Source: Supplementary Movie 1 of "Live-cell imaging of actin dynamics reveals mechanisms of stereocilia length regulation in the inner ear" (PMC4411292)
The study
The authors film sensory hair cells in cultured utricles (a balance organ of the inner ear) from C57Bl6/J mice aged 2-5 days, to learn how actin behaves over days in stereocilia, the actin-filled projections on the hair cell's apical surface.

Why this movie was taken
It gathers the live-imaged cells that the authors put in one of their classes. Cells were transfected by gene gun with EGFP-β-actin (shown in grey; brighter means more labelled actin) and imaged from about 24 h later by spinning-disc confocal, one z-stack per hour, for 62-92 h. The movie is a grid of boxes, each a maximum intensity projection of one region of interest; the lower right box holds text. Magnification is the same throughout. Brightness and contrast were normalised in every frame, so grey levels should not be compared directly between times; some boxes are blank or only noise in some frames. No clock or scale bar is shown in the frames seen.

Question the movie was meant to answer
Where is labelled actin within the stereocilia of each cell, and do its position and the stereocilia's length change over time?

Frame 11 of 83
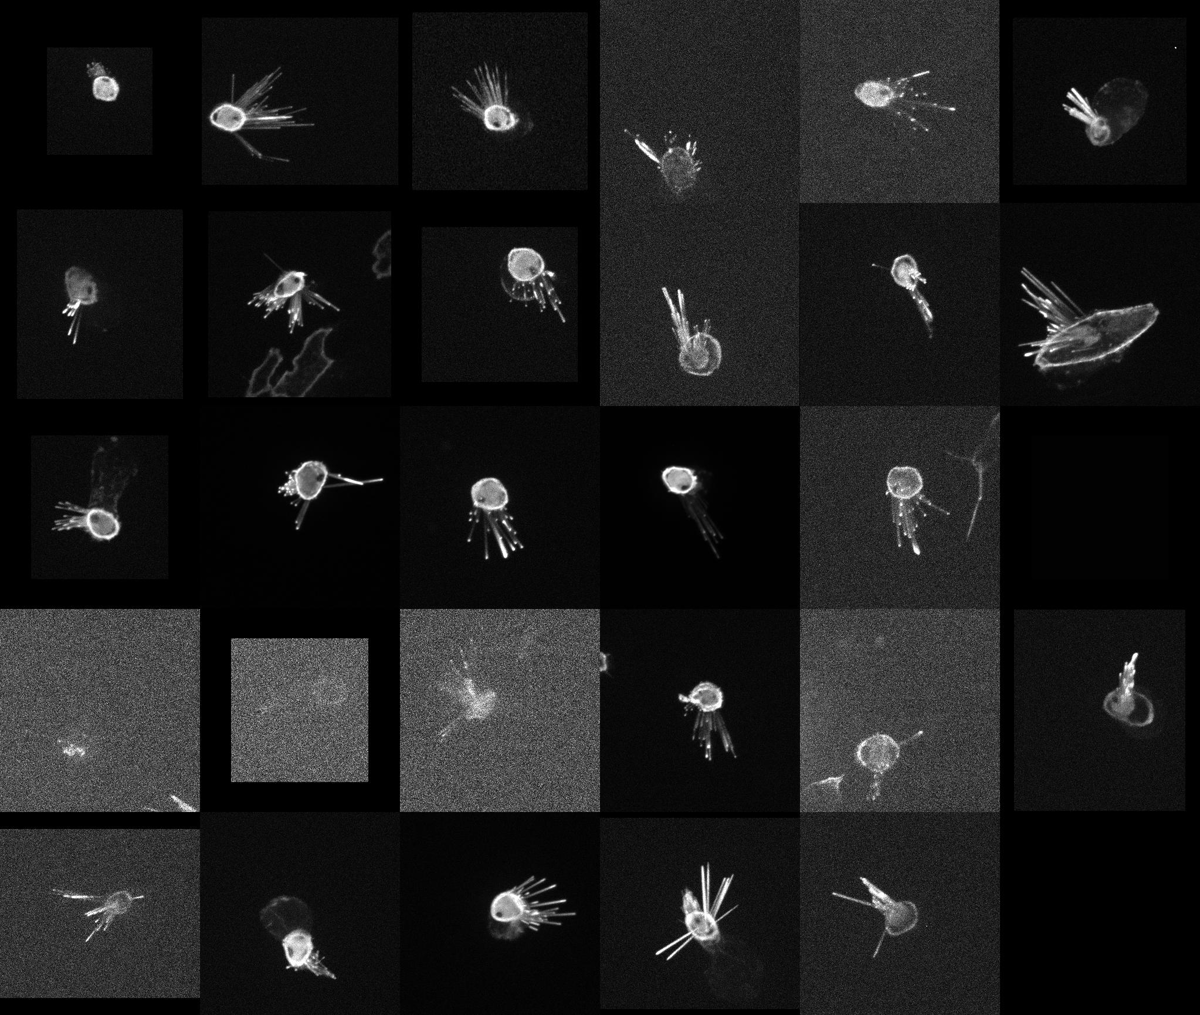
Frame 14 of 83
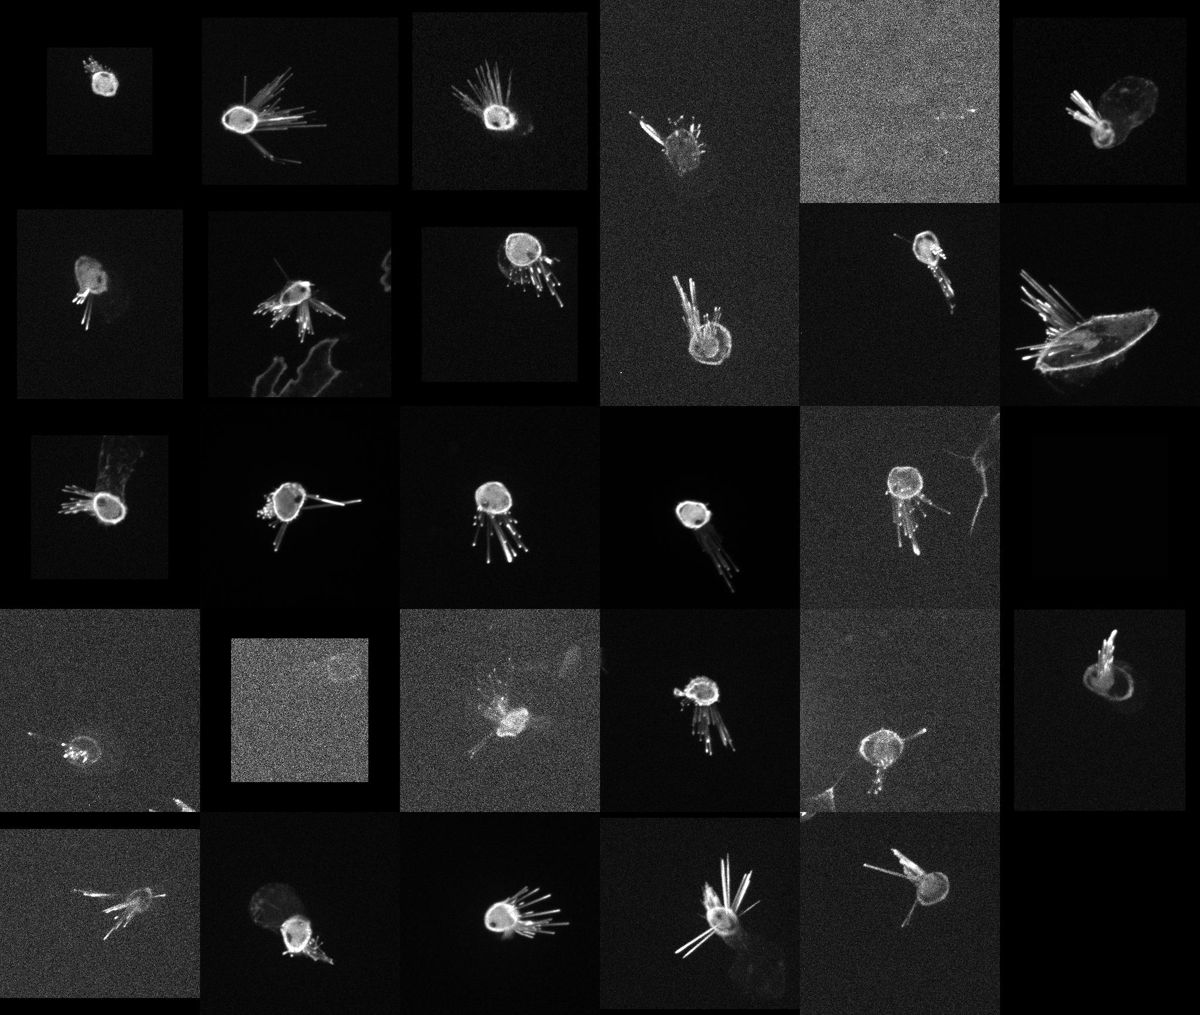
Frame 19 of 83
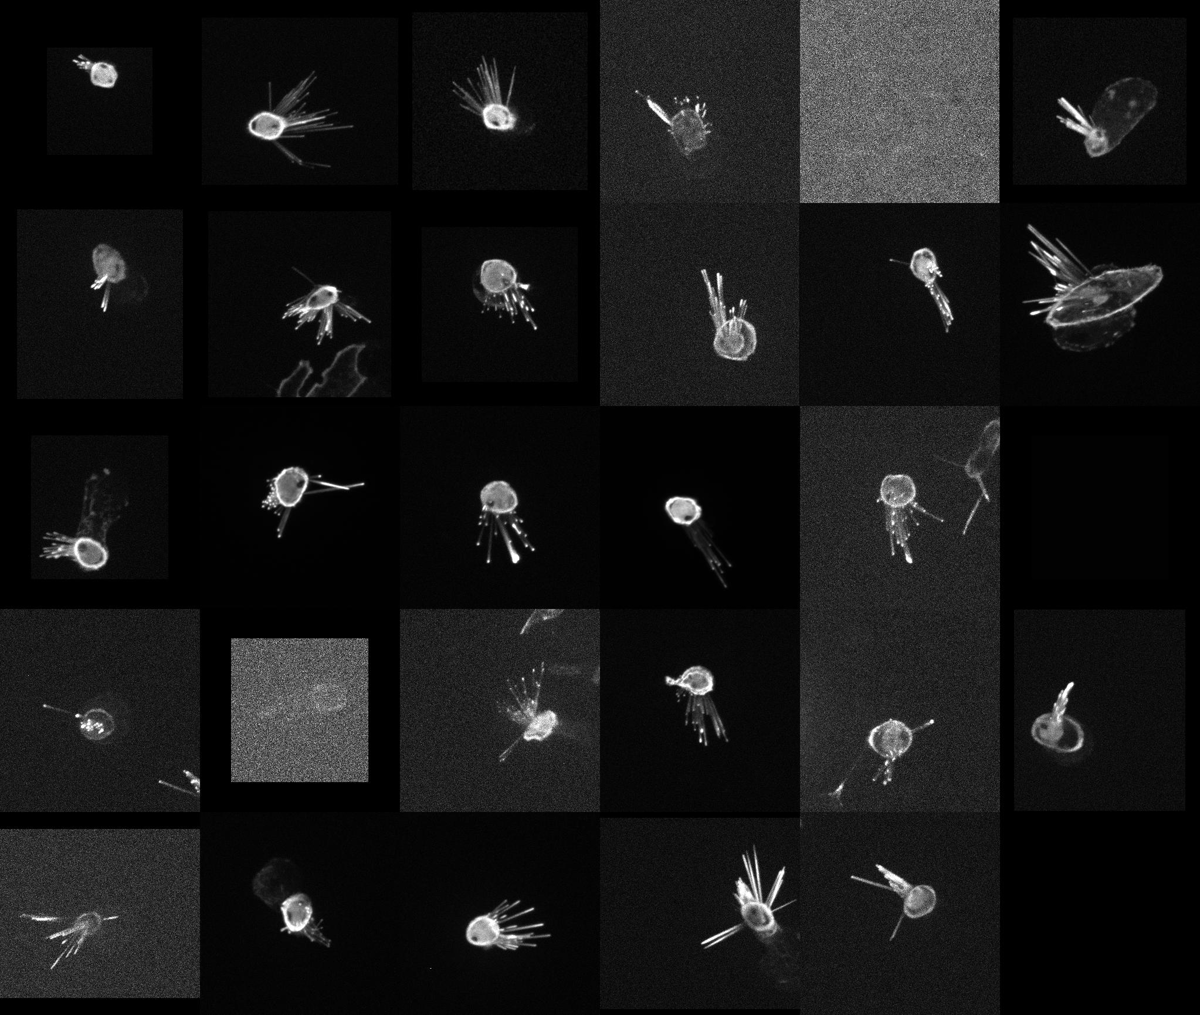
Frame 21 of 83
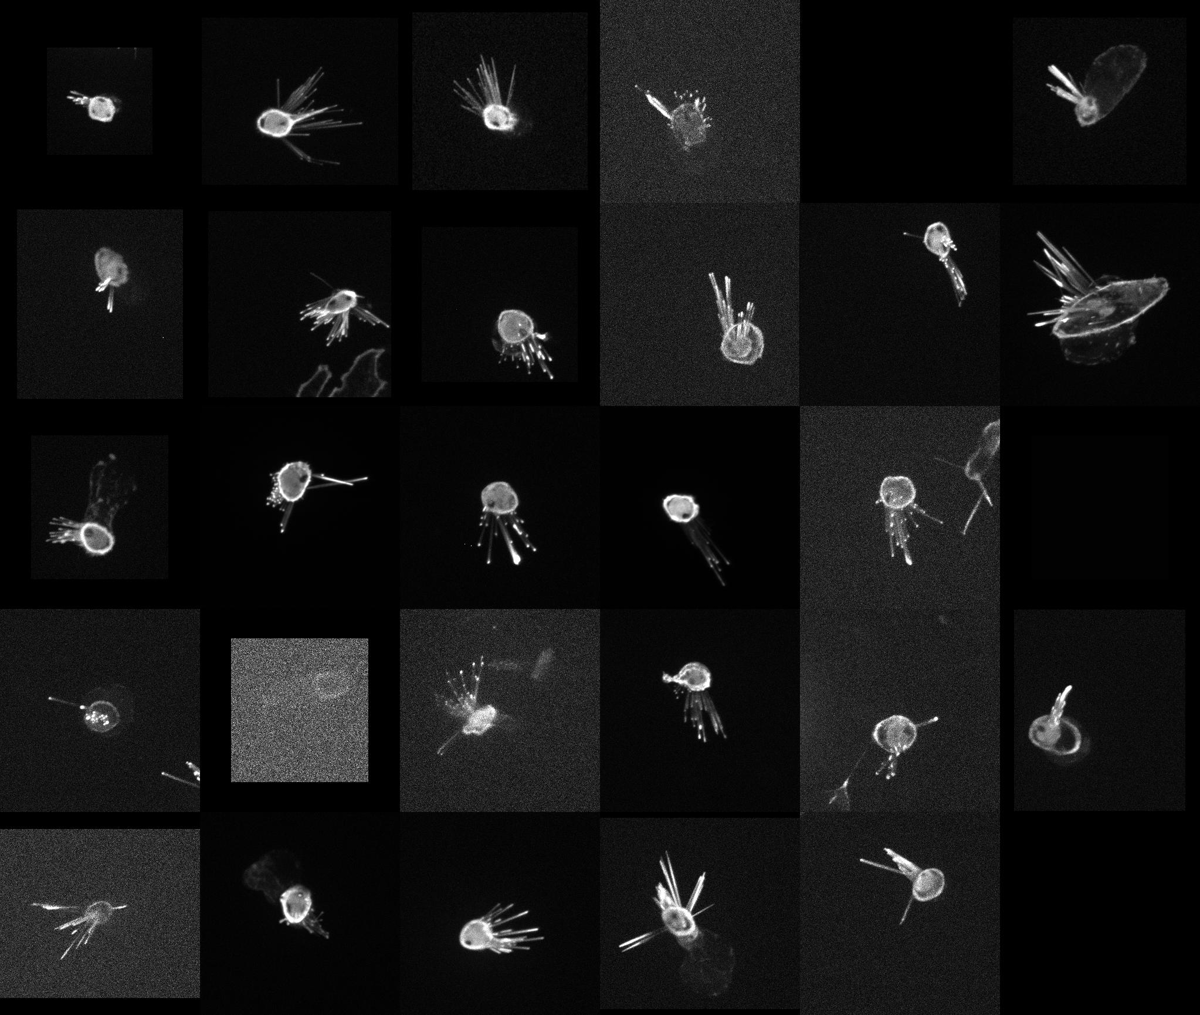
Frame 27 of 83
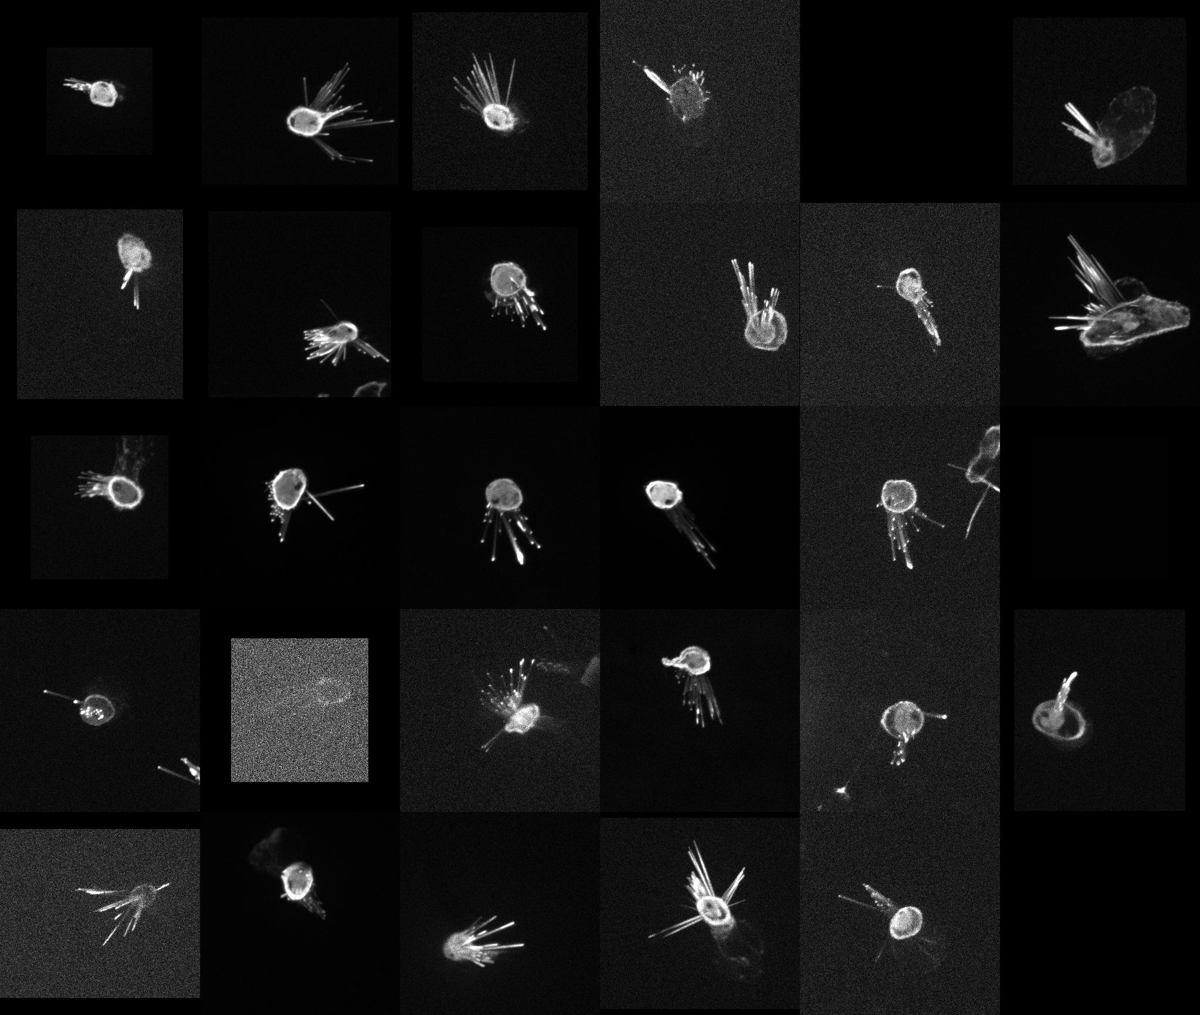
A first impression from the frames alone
Thin straight actin thread joins the hair cell to a fan-ended process, then is gone within two hours. Seen: the fan condenses to a spot, and by about frames 14-28 a thin straight line runs from it to the edge of the hair cell top. By frame 30 thread and spot are gone from that place, with only a faint speck near the region edge. Inference: the thread may be a filopodium, retraction fibre or bridge under tension that broke or withdrew. Communication between the cells is speculation. The notes described the fan but not the thread.

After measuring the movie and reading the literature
Stretched actin thread beside hair cell parts
In one cultured mouse hair cell, a thin actin-containing thread ran for about 16 hours to a fan-shaped piece of cell beside it, lengthened as the two moved apart, and parted between two hourly frames, leaving a faint bead that moved back to the hair cell.

This is one event in one cell, and two limits come first. Whether thread, fan and hair cell share a depth cannot be tested, because the movie holds only projections. Tension, which could be tested, found no support: the hair cell moved at about the same 2-4 pixels per hour before and after the break.

A hair cell in a cultured neonatal mouse utricle has an actin-labelled fan at its edge when it comes into view (frames 8-10). The two then separate and a thin, straight line appears between them. A search limited to the thread's direction, judged against equally searched null directions, finds it in frames 15, 16 and 18-28 and not in 29-31. A free search finds it in frames 13-23 but misses it in 11, 24, 25 and 27, and it is weak in 12. The loss takes one hourly step, shorter than first reported.

The two ends belong to objects that move differently. The knot left by the shrinking fan stays nearly still while the hair cell moves up and right, so the gap grows from 26 to about 67 pixels, roughly 6 to 15 micrometres. After the break a faint bead on the same bearing moves into the hair cell over about five hours. This argues against chance overlap without excluding it.

The knot does not vanish: a spot, probably the same one, shifts to the left crop edge by frame 30 and is clipped there. That move came an hour late and roughly across the thread's axis, so it is not simple recoil. An owner pulling its process in would fit, but that is inference.

The plainest reading is a retraction fibre or tether between a labelled neighbour and the hair cell. The main rival is a process of the hair cell itself that pinched off. The returning bead favours that rival, as do hair-cell extensions in two other movies and known basolateral processes of type II hair cells; the thread leaving on the bundle side weakens it. The owner of the fan lies outside the crop and carries no marker.

None of five other movies, seen in sampled frames, showed a matching event. The paper's text, Figures 1-5 and Supplementary Figure 1 do not report it, and the searches found no utricle time-lapse of it. What is new is a single hourly record of a familiar kind of structure in gene-gun-treated tissue, with no evidence for signalling.

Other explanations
(1) A process of the hair cell itself with a fan-like end, which thinned and pinched off (about 25%). For: the bead returns to the hair cell; other labelled hair cells have long actin-rich extensions (Movies 2 and 4); type II utricular hair cells have basolateral processes. Against: the thread leaves on roughly the stereocilia side, whereas visible cell bodies in other boxes lie opposite the bundle, though this bundle is splayed and the tilt unknown; and the fan spreads to the crop edge. (2) A migrating macrophage, stromal cell or neurite growth cone (about 12%). For: fan shape and motility. Against: macrophages in normal mouse utricle lie mostly below the epithelium. No marker identifies the owner, so this overlaps with the favoured reading. (3) Chance overlap at different depths (about 6%). Against: the upper end tracks the moving cell and the bead moves into it. Not excluded without z-stacks. (4) Noise, scaling or splice artefact (about 2%). Against: the maximum-matched null, and unchanged background noise across the break (sd 3.5 in frames 28 and 29).

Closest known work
Nearest opened paper: PMC5338920 (opened in part). Same: mouse utricle, hair-cell basolateral processes, and F-actin-rich supporting-cell structures attached to hair cells. Differs: adult fixed tissue, no stretching or parting. Left as new: only the hourly record of one thread lengthening, parting and leaving a bead. PMC4406144 (opened in part): macrophage processes appear to contact hair cells after hair-cell killing, fixed tissue. PMC4411292 (opened): source, same pixels, event not described. PMC6997949 and PMC11257967 (search openings only): reviews of nanotubes, cytonemes and bridges in other tissues. PMC10120322 (search opening only): migrasomes, background. Retraction fibres are established knowledge. Eight searches found no utricle time-lapse of such a thread; search covers titles and abstracts of open papers only.

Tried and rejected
Noise, splice or display artefact: rejected by the angle-limited test with a maximum-matched null. Chance overlap: made unlikely by the moving end and the returning bead, not excluded. 'Thread gone within two hours': narrowed to one hourly step. 'Spot gone by frame 30': corrected, a spot reaches the left crop edge and is clipped. 'Tension snapped it': no jump in hair-cell speed and the knot's move is across the axis; not supported. Communication: no evidence. Failed or adverse measurements: display and tracking on RGB frames (redone in 13); free search at frames 11, 12, 24, 25, 27; angle-limited search returned no value at frames 12-14 and 17.

